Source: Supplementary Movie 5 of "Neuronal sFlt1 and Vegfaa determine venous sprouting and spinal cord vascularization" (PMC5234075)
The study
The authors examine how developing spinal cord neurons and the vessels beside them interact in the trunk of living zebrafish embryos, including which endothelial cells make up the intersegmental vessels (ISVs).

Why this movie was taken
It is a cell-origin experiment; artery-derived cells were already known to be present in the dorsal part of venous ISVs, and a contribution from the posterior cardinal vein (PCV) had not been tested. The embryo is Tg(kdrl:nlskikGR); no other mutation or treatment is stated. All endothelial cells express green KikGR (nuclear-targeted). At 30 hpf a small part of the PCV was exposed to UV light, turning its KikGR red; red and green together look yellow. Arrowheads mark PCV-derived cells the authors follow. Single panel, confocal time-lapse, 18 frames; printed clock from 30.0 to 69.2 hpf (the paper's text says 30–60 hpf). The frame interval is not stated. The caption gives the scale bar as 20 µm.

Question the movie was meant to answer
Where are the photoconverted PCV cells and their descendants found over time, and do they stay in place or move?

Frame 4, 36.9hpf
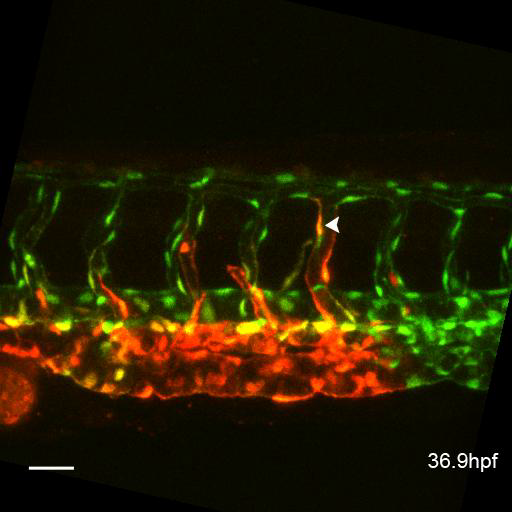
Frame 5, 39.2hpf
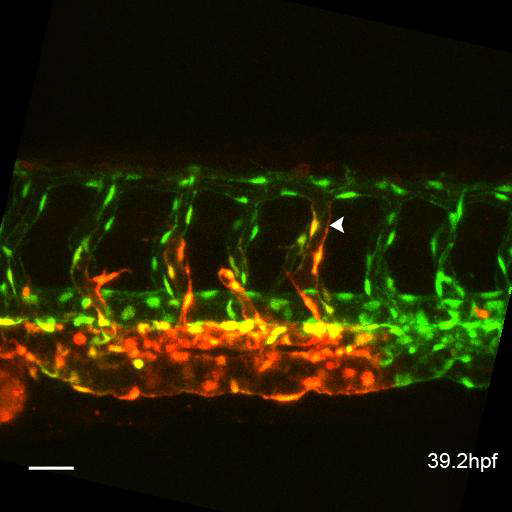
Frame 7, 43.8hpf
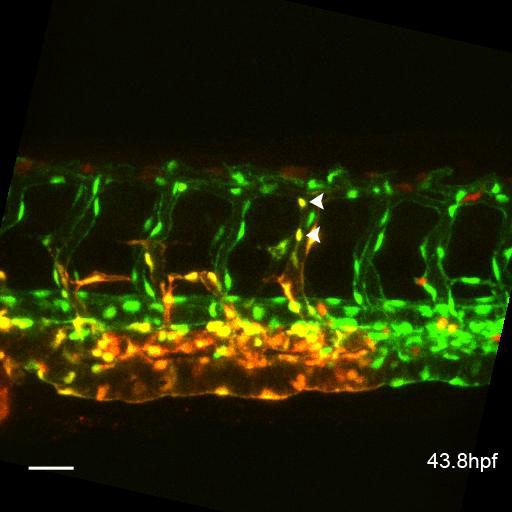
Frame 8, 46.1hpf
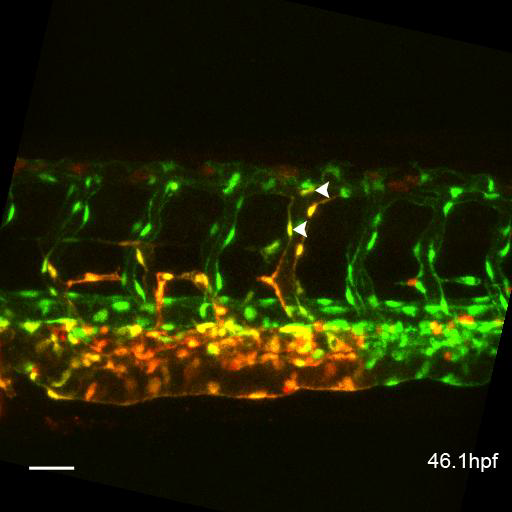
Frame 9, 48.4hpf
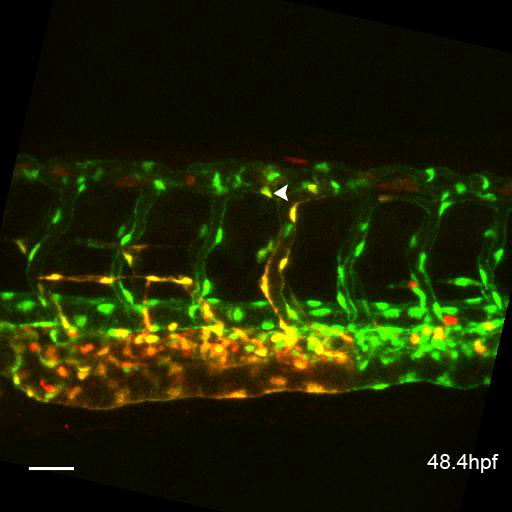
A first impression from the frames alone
The root of one venous ISV has walls of two different label histories. In the frames, a weakly converted process lies at the tailward side of the base by 36.9 hpf. From about 48 hpf a mostly unconverted wall runs from the PCV up into the lower ISV, opposite a converted wall, with a dark round opening between the two roots in later frames. Possible explanations are PCV cells recruited from both sides of the conversion boundary, or an arterial base cell pulled off the aorta and retained as the vein's root. Either would make the root polyclonal rather than the product of one sprout. The second would mean an arterial cell anchors the vein to the PCV.

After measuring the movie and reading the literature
Two sides of a vein's root carry different labels
In one vessel of one zebrafish embryo, the two walls where a new trunk vein joins the main vein carry strong and weak label, most simply because a second, only partly labelled cell from the upper edge of the same main vein joined the first, although where that cell came from was not seen.

Limits first: this is 1 of 1 readable converted venous root, in one embryo, in projection. Depth, single-cell conversion, aorta-only conversion and junction labels could not be tested, so origin and separate ancestry are inferred.

When a trunk artery branch is rebuilt into a vein, a sprout from the posterior cardinal vein (PCV) joins it and the aortic link is lost. The first reader saw two label histories in the root and proposed cells from both sides of the conversion boundary or a retained arterial cell.

The difference is real. From 36.9 to 69.2 hpf the headward wall is strongly converted and the tailward wall weaker. Red/green slope falls from 4.3 to 0.9 headward and 0.9 to about 0.5 tailward; unconverted medians stay near 0.3, with overlapping scatter in one frame. The tailward wall is not unconverted: at equal green it carries more red than unconverted tissue (67-104 against 41-46). Late greenness reflects new green protein and saturation.

Partial label is common in the treated stretch. The PCV's upper edge brackets the wall's value at 36.9 hpf but is redder in the frames either side. A weakly red body appears at that edge at 34.6 hpf where the strand appears next, and the converted PCV extends past the root. A second PCV cell from this edge is my leading reading, at about 65%.

Evidence against certainty: aortic cells above the treated stretch are also partly red. They are less red than the wall at 37-42 hpf but overlap it from 46 hpf. The old arterial base cap probably stays in the aortic roof, but its track breaks at one step. Overlying vessels occur in sister movies and are not excluded here.

The source paper prints this vessel in Fig. 4; the strand and root cell are visible but unnumbered, the schematic draws the root all venous, and the counts concern the dorsal part. One or two PCV cells enter 92% of venous ISVs, and 24% of sprouts have two nuclei at connection. A wild-type root likewise has a nucleus on the headward wall and one at the tailward foot. A multi-celled venous root is therefore ordinary. What is left as new is one example of unequal label between its walls; unequal label does not prove separate clones or an anchoring role. Converting single dorsal PCV cells, or the aorta alone, with 3D junction imaging would decide it.

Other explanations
1. Aortic cell (about 11%): either the old arterial base or a partly converted aortic wall/floor cell. For: aorta is partly converted and late label overlaps. Against: in f4-f6 the wall is redder than the headward aortic medians (0.79-0.96 against 0.40-0.64). The base cap is low in red (0.28-0.29, f4-f5) and a nucleus consistent with it stays in the aortic roof (0.21, f7-f9); but its f6 reading was 0.50 (on a crossing red strand) and its f5-f6 step was 15 px against 5 px for a neighbour, so that track is broken there.
2. Weakly labelled contralateral or neighbouring vessel, or lymphatic sprout, projected onto the root (about 10%). For: olive cells and an outer strand nearby in f4-f11; sister movies show ISVs overlapping in projection. Against: the wall stays beside the lumen to f18. Not excluded.
3. Diluted sister of the strong cells (about 8%). Against: already weak when first seen (0.91 against 4.31); division alone does not change the ratio. Unequal new green synthesis was not measured.
4. Cell from beyond, or on the blur of, the conversion boundary (about 6%). Against: red above unconverted level, position inside the treated stretch.
5. Bleaching, drift, saturation or spectral bleed alone: rejected as sole cause.

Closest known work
Nearest: PMC8918813 (passages opened): nuclear tracking, the PCV contributes one or two cells in 92% of vISVs. Same: several venous cells enter one vISV. Left as new: only that the two root walls differ in label in one vessel.
PMC7904002 (passages opened): one nucleus in 76% and two in 24% of secondary sprouts just before connection.
PMC6294260 (passages opened): converted PCV cells line vISVs and displace arterial cells dorsally; no root mosaic.
PMC4689221 (passages opened): converted dorsal PCV cells found only in trunk ISVs among vessels examined.
PMC6737902 (passages opened): three-way DA-ISV-PCV links resolve by losing one link; no retained arterial anchor in passages read.
PMC8205915 (passage opened): dorsal PCV polarisation of nuclei needs grb2b; no root lineage.

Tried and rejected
Raw red fractions were biased by saturation and aortic background; slopes replaced them. Reading the wall as unconverted failed. Using low red to exclude an aortic origin failed late, because treated-stretch aorta is also partly red. The edge-row match failed outside f4. The cap track was broken at f5-f6. Roots in Movies 2 and 3 were unreadable. The scale bar is 45 px, implausibly long for 20 µm given ISV spacing (inference), so distances stay in pixels. The f3 blob at (335,282) was mixed with a red cell and not used.

